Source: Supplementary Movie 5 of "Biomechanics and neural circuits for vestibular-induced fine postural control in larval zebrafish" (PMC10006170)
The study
The authors roll-tilt 6-day-old zebrafish larvae in a small water-filled chamber, in the dark under infrared light, film their behaviour, and ask how fish respond to the tilt without swimming and which neurons and muscles are involved.

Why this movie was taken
It tests the role of the gas-filled swim bladder. The bladder was punctured with a glass pipette and its air released 3 to 4 hours earlier; the head is free and the water contains 12.5% sucrose to compensate for lost buoyancy. No fluorescent marker is used. Top left: frontal view, mirror-flipped so that left (L) and right (R) match the dorsal view. Right: dorsal view, from a camera that rotates with the chamber, so a fish that rolls relative to the chamber looks oblique. Middle left: chamber tilt (left-down, up to 20°) from -2 to 8 s; the darkened trace shows elapsed time. The white or magenta arrowhead, added by the authors, marks a body level to watch. Filmed at 100 frames per second; no scale bar is shown.

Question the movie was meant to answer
How do the head roll angle and body shape of a fish without a gas-filled swim bladder behave during and after a roll tilt?

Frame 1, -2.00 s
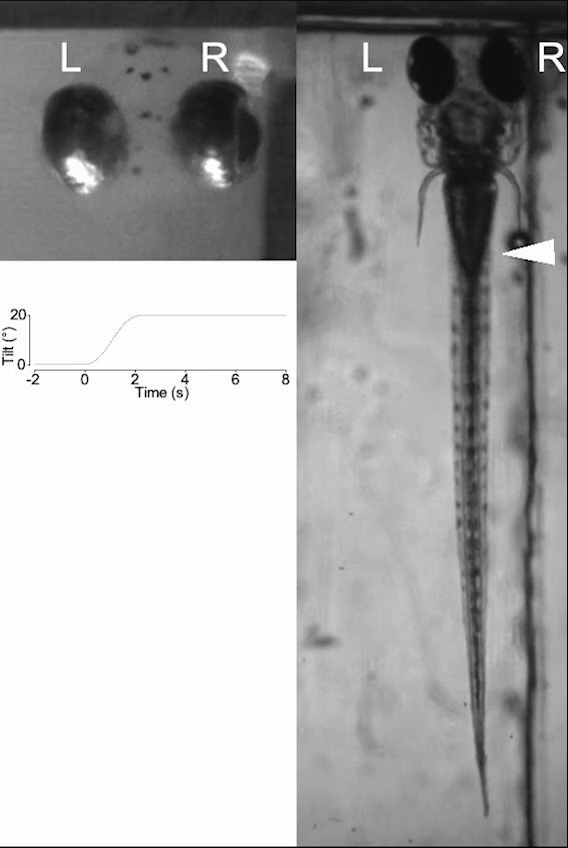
The animal is a 6-day-old zebrafish larva, whose balance depends on both reflex circuitry and body mechanics. In larval zebrafish, utricular hair cells loaded by an otolith sense roll. Other work traces a pathway from the tangential vestibular nucleus, through midbrain reticulospinal neurons (nMLF), to spinal motor neurons and the posterior hypaxial muscles beside the swim bladder. With a gas-filled bladder, slight trunk flexion toward the ear-up side carries the buoyant gas toward the ear-down side of the centre of mass. Buoyancy and weight then act along different lines, and their torque rolls the fish upright without swimming.

Here the gas has been released, while sucrose in the water restores overall buoyancy but not that concentrated lift. The test separates command from consequence: the fish may still sense tilt and bend, yet gain little righting torque. Because the test is in the dark, visual cues should contribute little.

Two seconds before the tilt, the larva is close to dorsal-up: its eyes sit at nearly equal heights and, from above, its head and trunk look roughly symmetrical. The trunk is nearly straight at the arrowhead, by the bladder region, with only a slight rightward drift toward the tail tip. The pectoral fins trail backward but stand clear of the flanks, and no swimming bend is evident, giving a resting baseline.

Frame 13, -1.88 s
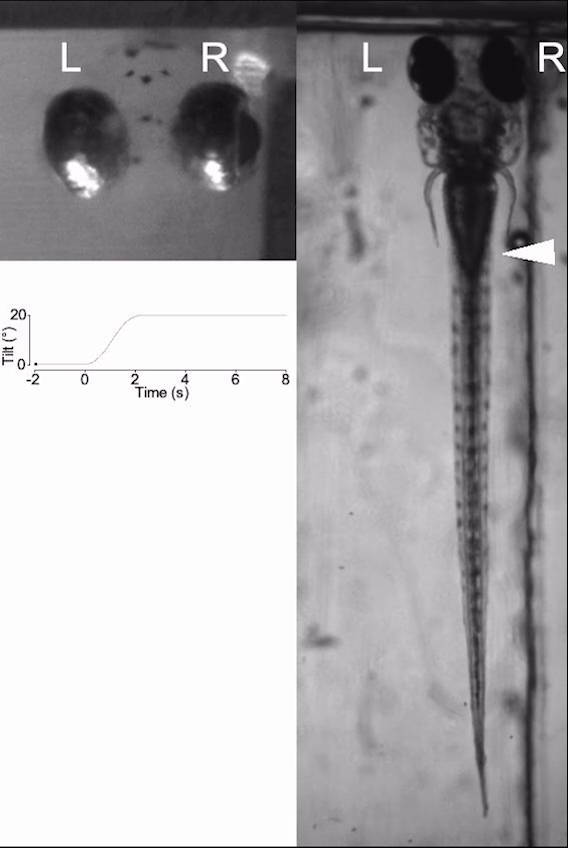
Both pectoral fins draw in toward the trunk while the axial body stays quiet. Their tips sweep medially over about a tenth of a second, the left fin more clearly, while the trunk at the arrowhead and the tail keep their shape, so this is not a swimming bout. The cause could be gentle adductor muscle activity or passive settling after an earlier fin movement; the frames cannot separate them.

The head sinks as the fins fold, quickly at first and then more slowly. Both sides drop almost together, so any left-down roll is well under a degree. Loss of lift after an earlier fin stroke, slight pitching or imperfect buoyancy matching could each cause the sinking. The chamber is still level, so none of it is a response to the imposed tilt. The fish is probably sinking slightly even at rest, and its baseline is not perfectly static.

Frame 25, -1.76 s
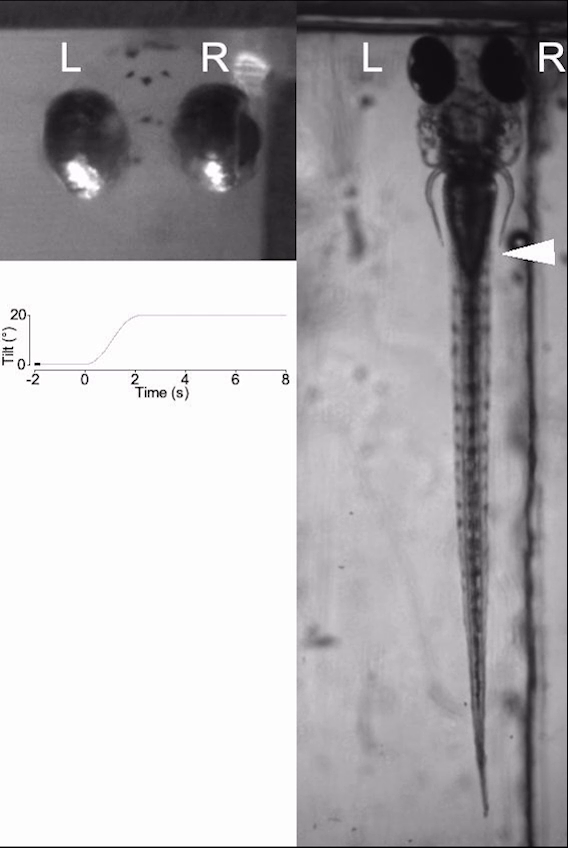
The pectoral fins keep folding toward the trunk, completing more of the closure seen in the last note, while the body axis stays at rest. The right fin now moves more than the left, so the two sides are closing together with slightly different timing, not alternating. In other larval zebrafish, slow swimming pairs rapid, left-right alternating fin beats at about 30 per second with axial bending (PMC4097112). Here the closure is slow, lasting roughly a quarter of a second so far, and the trunk at the arrowhead and the tail stay almost straight. That fits low adductor tone or elastic recoil at the end of an earlier fin movement, though muscle activity cannot be seen.

The head goes on sinking, more slowly than before, while the eyes hold nearly the same relative heights. Fin closure therefore brings no clear roll but does accompany a steady loss of height, as expected if the fins had been holding the head up. The chamber is still level, so the fish has no imposed tilt to correct.

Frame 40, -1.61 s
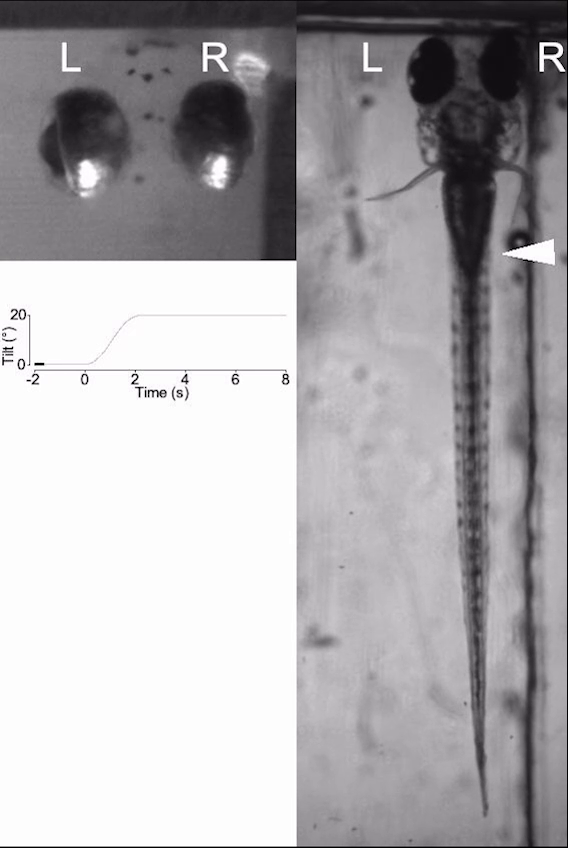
The larva makes a spontaneous, rapid horizontal eye movement to the right and throws both pectoral fins open, without swimming. After staying still for roughly 50 ms, the eyes start first. Both turn rightward by about 20° within roughly a tenth of a second; the lens bulge appears beside the left eye and shrinks from the right as the left eye turns toward the nose and the right toward the tail. This paired shift looks like a saccade; in larval zebrafish, abducens motor neurons drive one lateral rectus while internuclear neurons excite the motor neurons of the opposite eye's medial rectus (PMC6936144).

The fins follow within about 20-30 ms. Both open almost together, the left sweeping out from the flank and the right opening beside the chamber wall, and then they immediately reverse and reopen, so a beating bout has begun. Such fast opening after a pause probably needs abductor contraction. Shared hindbrain drive could link eyes and fins, but coincidence is possible. The head stops sinking and starts to rise with the first strokes, which suggests the fins push water downward. The trunk and tail stay straight, the eyes stay nearly level, and the chamber has not tilted, so this is not a righting response.

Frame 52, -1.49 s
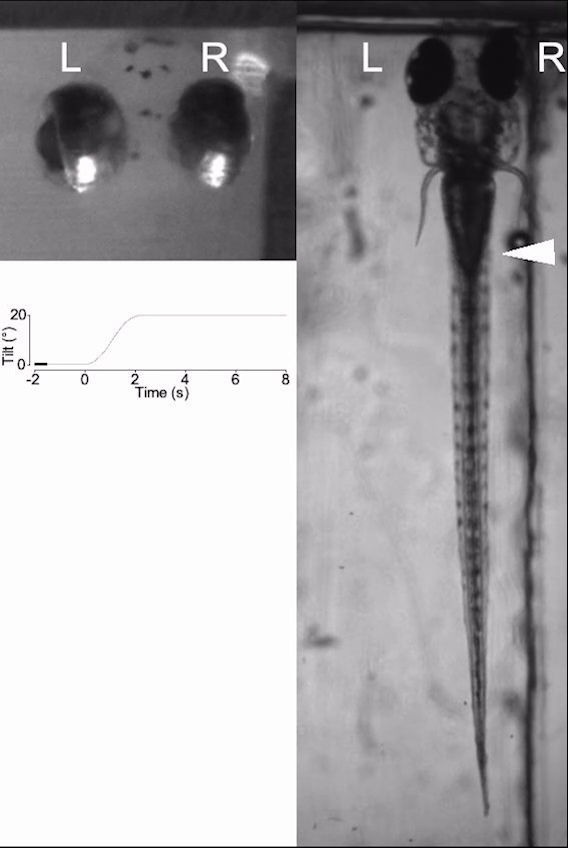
The larva is now beating its pectoral fins rapidly and out of step while the trunk stays straight. The left fin reverses almost every 20 ms, alternately straight out and folded or curved back, and the right tends to fold when the left is out. One cycle therefore lasts about 40 ms or less, near the roughly 30 beats per second reported for larval fins (PMC4097112). Alternating fin motor output probably drives it, apparently without engaging the axial swimming circuit: no tail bend or clear advance accompanies the strokes. Such fin-only bouts are known in larvae but uncommon. In other larvae, fin beating mixes water near the skin and is thought to aid cutaneous respiration, a possible role here too.

The head is lifted by several per cent of an eye height in the first tenth of a second of beating, then bobs and partly sinks. It rocks by about a degree with individual strokes but ends with the same roll, so fin forces here raise the head without levelling it. The eyes hold their rightward position, consistent with tonic gaze-holding after the saccade. The chamber remains level.

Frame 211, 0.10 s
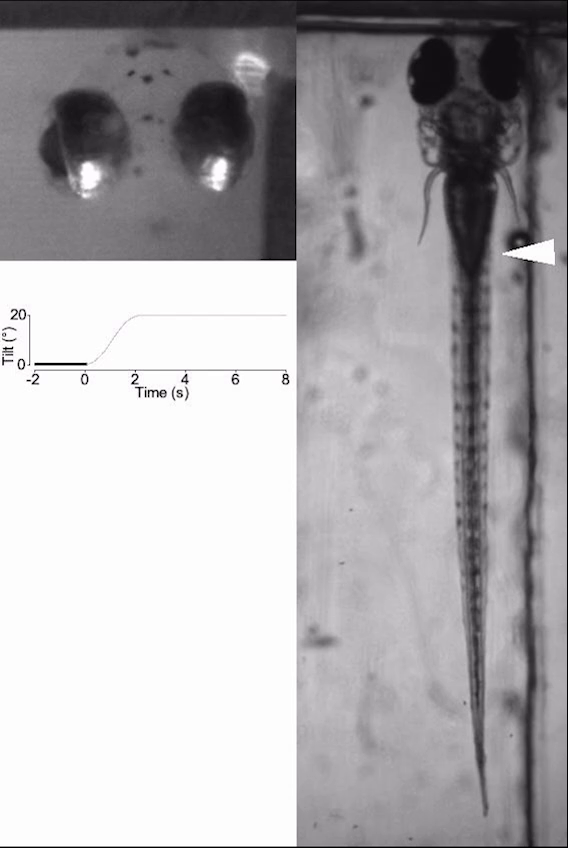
The larva reaches the start of the tilt without swimming, but its pectoral fins have settled into a rhythm of short bouts. The first burst ends at about -1.28 s; shorter bouts follow near -0.86 and -0.42 s, and another is just starting now. Each one lifts the head abruptly by roughly a twentieth of an eye height, and the head sinks steadily while the fins are folded. The fin motor system is therefore rhythmically active before any tilt, and the bout beginning now fits that rhythm too well to be called a tilt response.

The eyes largely keep their rightward position about 1.7 s after the saccade, probably through sustained activity in the hindbrain oculomotor integrator. Between bouts the head has also acquired a left-down bias, about a degree more than earlier. That shift was present before the chamber moved, so drift or imperfect buoyancy matching is likelier than a vestibular effect. Later head roll should be measured from this baseline of about 2°. The trunk at the arrowhead stays straight; with the chamber barely moving, utricular input has hardly changed, so no reflex bend is expected yet.

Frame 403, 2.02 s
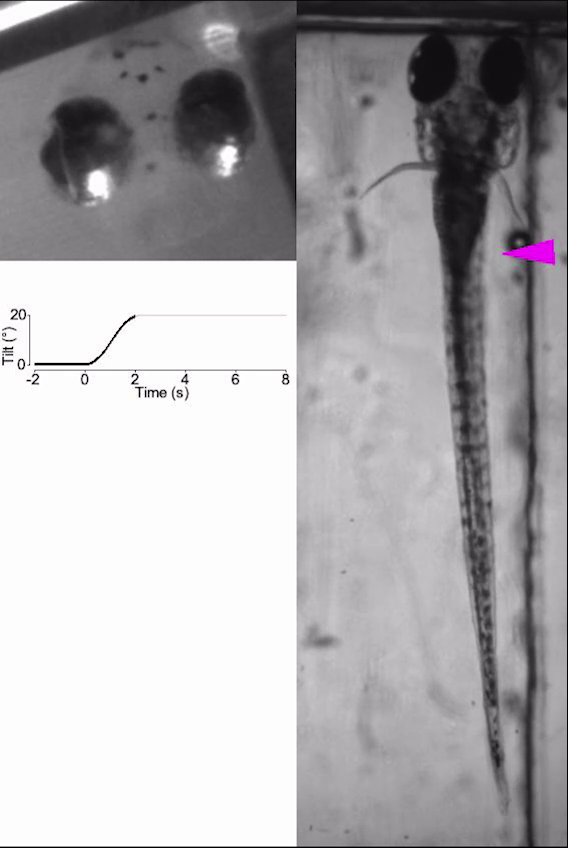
The larva has been rolled left ear down and answers with a tonic trunk bend toward its ear-up right side, without swimming. The bend begins while the chamber is still turning: it is clear by about 1 s, when the chamber has tilted some 9°. The trunk near the arrowhead bows left while the head turns a few degrees right and the caudal body swings right, and the curve is still growing as the chamber slows. The oblique view exaggerates it, because the rolled belly looks displaced to the left, but is unlikely to explain head and tail turning to the same side. A slow build-up without tail beats fits graded reflex drive, probably utricular input recruiting right posterior hypaxial muscle. Losing the gas has therefore probably not abolished the motor command.

The right eye now sits well above the left, giving a head roll of about 11°, roughly 9° beyond baseline. The chamber is close to 20°, so the fish has followed it by a little under half, as it did throughout the ramp; water lag, residual weight torque or fin forces could contribute. Whether the bend rights the fish must be judged during the hold.

The pectoral fins keep beating in bouts about every half second, as before the tilt, each lifting the head. The tilt has not visibly changed this rhythm.

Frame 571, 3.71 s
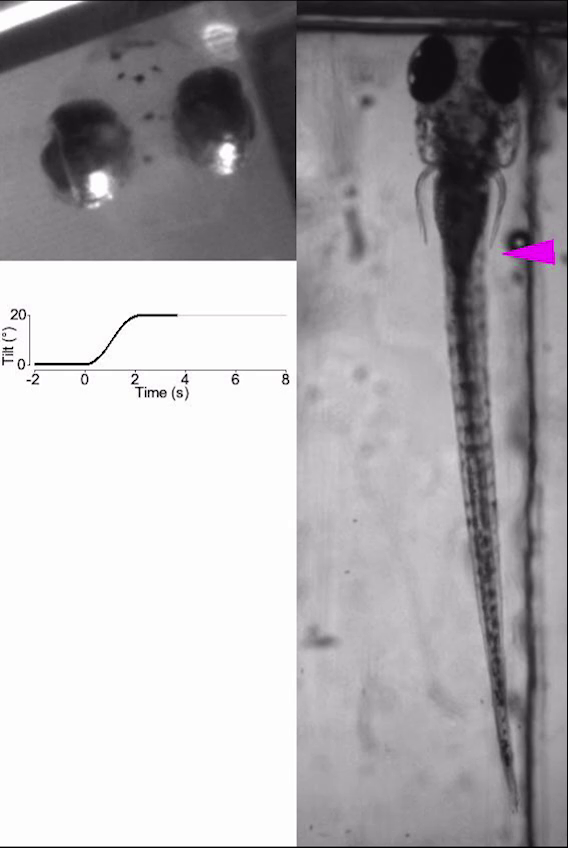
The larva holds its reflex bend, and steadily deepens it, but does not right itself. The chamber has been steady at 20° for about 1.5 s, yet head roll has crept on by about 2° to roughly 13°, left ear down. Residual water motion could explain that increment, but there is no sign of recovery. In the same study's intact fish, head roll is already back to or past level by this time, even when the pectoral fins have been removed.

Meanwhile the caudal body keeps drifting right, toward the ear-up side, without tail beats and without yet reaching a plateau, while the head keeps its own heading. This is what sustained utricular drive to right hypaxial muscle should produce while tilt error persists; vestibulospinal neurons in other larvae do encode sustained roll tilt, mostly from the utricle (PMC9908314). The command apparently continues but, without concentrated buoyant lift, probably generates little righting torque. Some of the extra bend could reflect a changed viewing angle.

The pectoral fins beat in three brief bouts, about half a second apart, and each lifts the head while rolling it toward upright by less than a degree for about a tenth of a second. Between bouts the fins are folded and the bend stays, so it does not depend on fin strokes.

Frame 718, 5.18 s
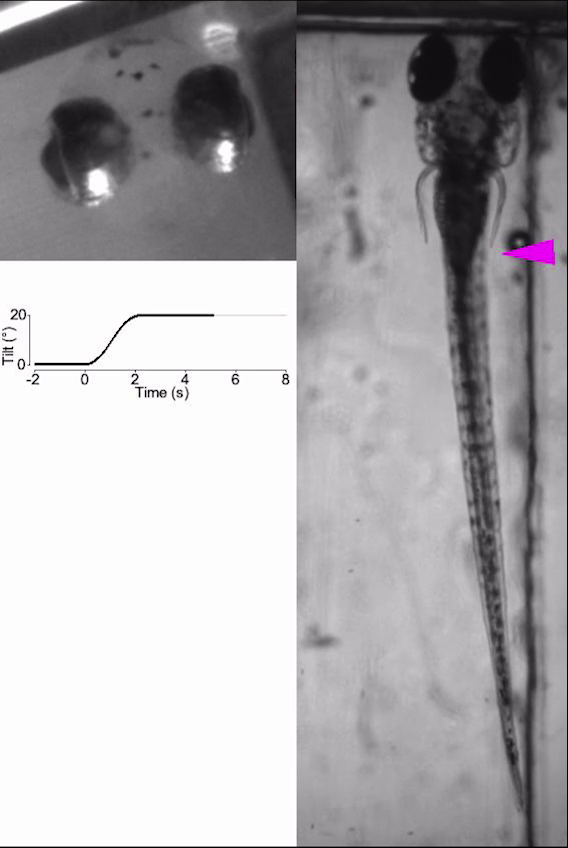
The larva keeps the reflex engaged without gaining any righting from it. Three seconds after the chamber stopped, the right eye sits above the left by nearly the same amount, so head roll remains about 13°. Both eyes have risen slightly together, a small lift without rotation. Because roll has not recovered and has hardly grown, residual water motion now looks an unlikely reason for the missing recovery.

The trunk near the arrowhead keeps its bow, and the tail has drifted a little further toward the ear-up side, more slowly than before and with no tail beats. Persistent utricular error would keep right hypaxial muscle active in this way; the command shows no sign of fading, but its mechanical effect is probably lost with the gas.

The pectoral fins leave their folded posture three times, near 4.0, 4.4 and 4.9 s, each time opening, beating for 0.1 to 0.2 s with the left sweeping widest, and refolding. Every bout lifts the head abruptly and it sinks again afterwards, but head roll is the same before and after, so this rhythmic fin activity produces no lasting righting either.

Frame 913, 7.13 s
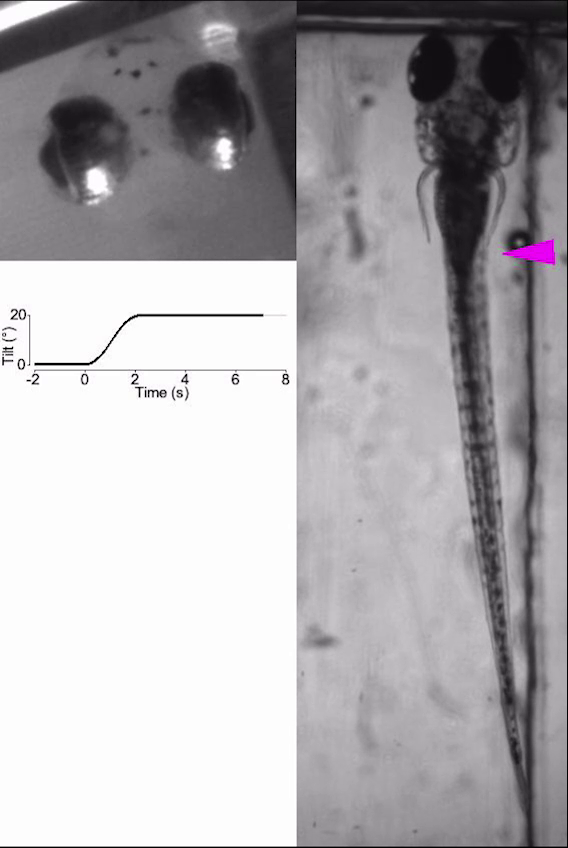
Five seconds after the chamber stopped, the larva is still bending toward its ear-up side and still not righting. The right eye sits above the left by about the same amount or slightly more, so head roll remains near 13-14°. The trunk at the arrowhead keeps its shape, and the tail has drifted slightly further right, without tail beats. The reflex command therefore probably shows little adaptation, as expected if the utricle keeps reporting an uncorrected tilt.

Because roll does not recover and worsens by no more than about half a degree, the torques on the body must nearly balance. Without gas, buoyancy and weight probably act almost through the same point, leaving the bend little leverage. The tail tip comes to overlap the chamber edge in this view and nearly stops there while the tail just ahead of it still moves, so light contact with the wall could also restrain the fish.

The pectoral fins beat near 5.5 and 6.0 s and then in a longer bout of about 0.4 s from 6.5 s, the left fin sweeping widest. That longer bout raises the head further than the others, and it ends slightly higher than at 5.18 s but no more upright, so stronger fin activity also brings no lasting righting.

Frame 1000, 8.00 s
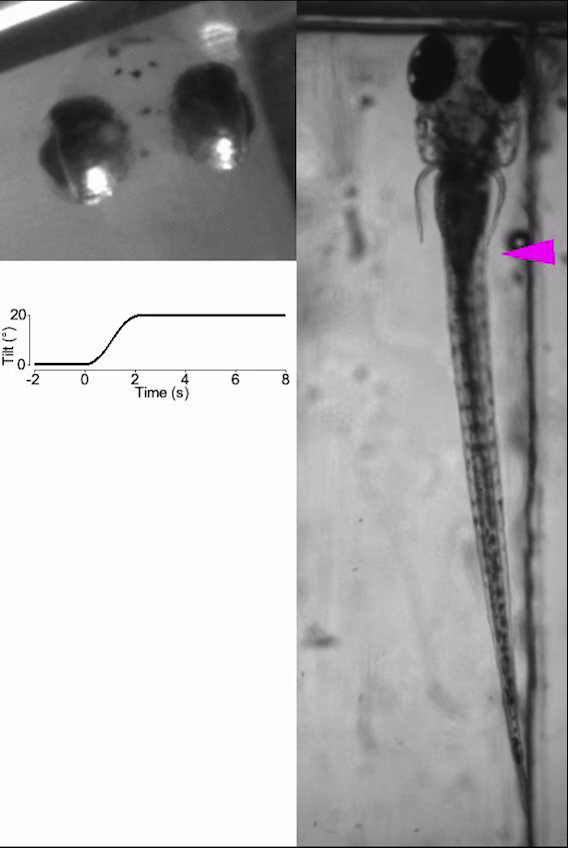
The larva ends the recording still bent and still rolled, so nearly six seconds of sustained reflex posture have not righted it. The right eye remains above the left by the same amount, a head roll of about 13-14°. The trunk at the arrowhead keeps its shape, and no tail beats appear. Persistent utricular drive to right hypaxial muscle remains the likeliest cause, though muscle activity is not visible.

The pectoral fins beat briefly near 7.25 s and again from about 7.7 s, when they open with the left widest and refold within roughly 0.2 s. Both eyes bob up together during the strokes and sink back, so the fins probably add brief lift or pitch without lasting roll torque. Such bouts have recurred about every half second, before the tilt as well as during the hold, so they need not be corrective.

This supports a preserved bending command with its buoyant leverage lost. In the same study's movies an intact fish, and one without pectoral fins, bend and return to near level within about a second of the end of the ramp, and a fish in viscous methylcellulose returns more slowly but nearly completely by 8 s. Possible tail contact with the wall and injury from the puncture remain alternatives in this one fish.

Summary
In larval zebrafish, utricular input is known to recruit posterior hypaxial muscle on the ear-up side, and the bend shifts the gas-filled bladder so that buoyancy and weight right the body. This larva lacks the gas. From -2 to 0 s it stays nearly dorsal-up with a straight trunk. At about -1.7 s it makes a rightward saccade-like eye movement of some 20° and starts a burst of fin beating. As the chamber tilts, the fish follows it by a little under half and bends its trunk and tail toward the ear-up side, clearly by about 1 s. By 2.02 s head roll is about 11° left ear down, roughly 9° beyond baseline against a 20° chamber tilt. The bend deepens slowly and lasts to 8 s without swimming, while head roll does not recover and creeps up by 2-3°, mostly in the first second or so of the hold.

Throughout, before and after the tilt, the pectoral fins beat in short bouts about every 0.5 s. Each bout lifts the head abruptly, and it sinks in between, so fins probably support the head without righting it.

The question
The movie answers the descriptive question clearly for one fish: without gas in the bladder, the head rolls with the tilt and does not recover, although the body bends and holds the bend. Frames at 0.10, 5.18 and 8.00 s show this best, with 2.02 s marking the end of the tilt. The causal question needs the same study's other movies: an intact fish and a fin-removed fish also roll and bend, but return to near level by about 3 s, and a fish in methylcellulose recovers slowly by 8 s. Together they fit a preserved command that has lost its buoyant leverage, and argue that fins are not needed for righting. Each is a single fish. Oblique viewing may exaggerate the bend, late tail contact with the wall may restrain the body, and puncture injury is not excluded.

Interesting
1. The head's sawtooth rise and fall follows the fin bouts one for one, so fin strokes probably offset a small sinking or pitching tendency. It is not a consequence of losing the gas: the intact fish shows a similar sawtooth, about every 0.3 s. I am confident of the rhythm and of its link to the fins, less so of its purpose, since larval fin beating also serves to mix water near the skin (PMC4097112). Varying sucrose and oxygen, and immobilising the fins in punctured and intact fish, would test it.

2. The head settles at a little over half the added chamber tilt and stays there, so a residual restoring torque may remain, perhaps from bottom-heaviness or the bend itself. Wall contact and fin forces are alternatives, though fin bouts turn the head upright by only about half a degree and only for about a tenth of a second. Confidence is low to moderate. A larger chamber, with paralysed and unparalysed punctured fish, would separate passive from active torque.

3. The eye movement precedes fin opening by about 20-30 ms, and the eyes seem to keep a largely rightward position to the end, despite the tilt. Shared hindbrain drive and long gaze-holding could explain this; the timing is clear, but coupling rests on one event, and later fin bouts come without saccades. Many spontaneous saccades tracked with fin motion, plus hindbrain calcium imaging or ablation, would test it.

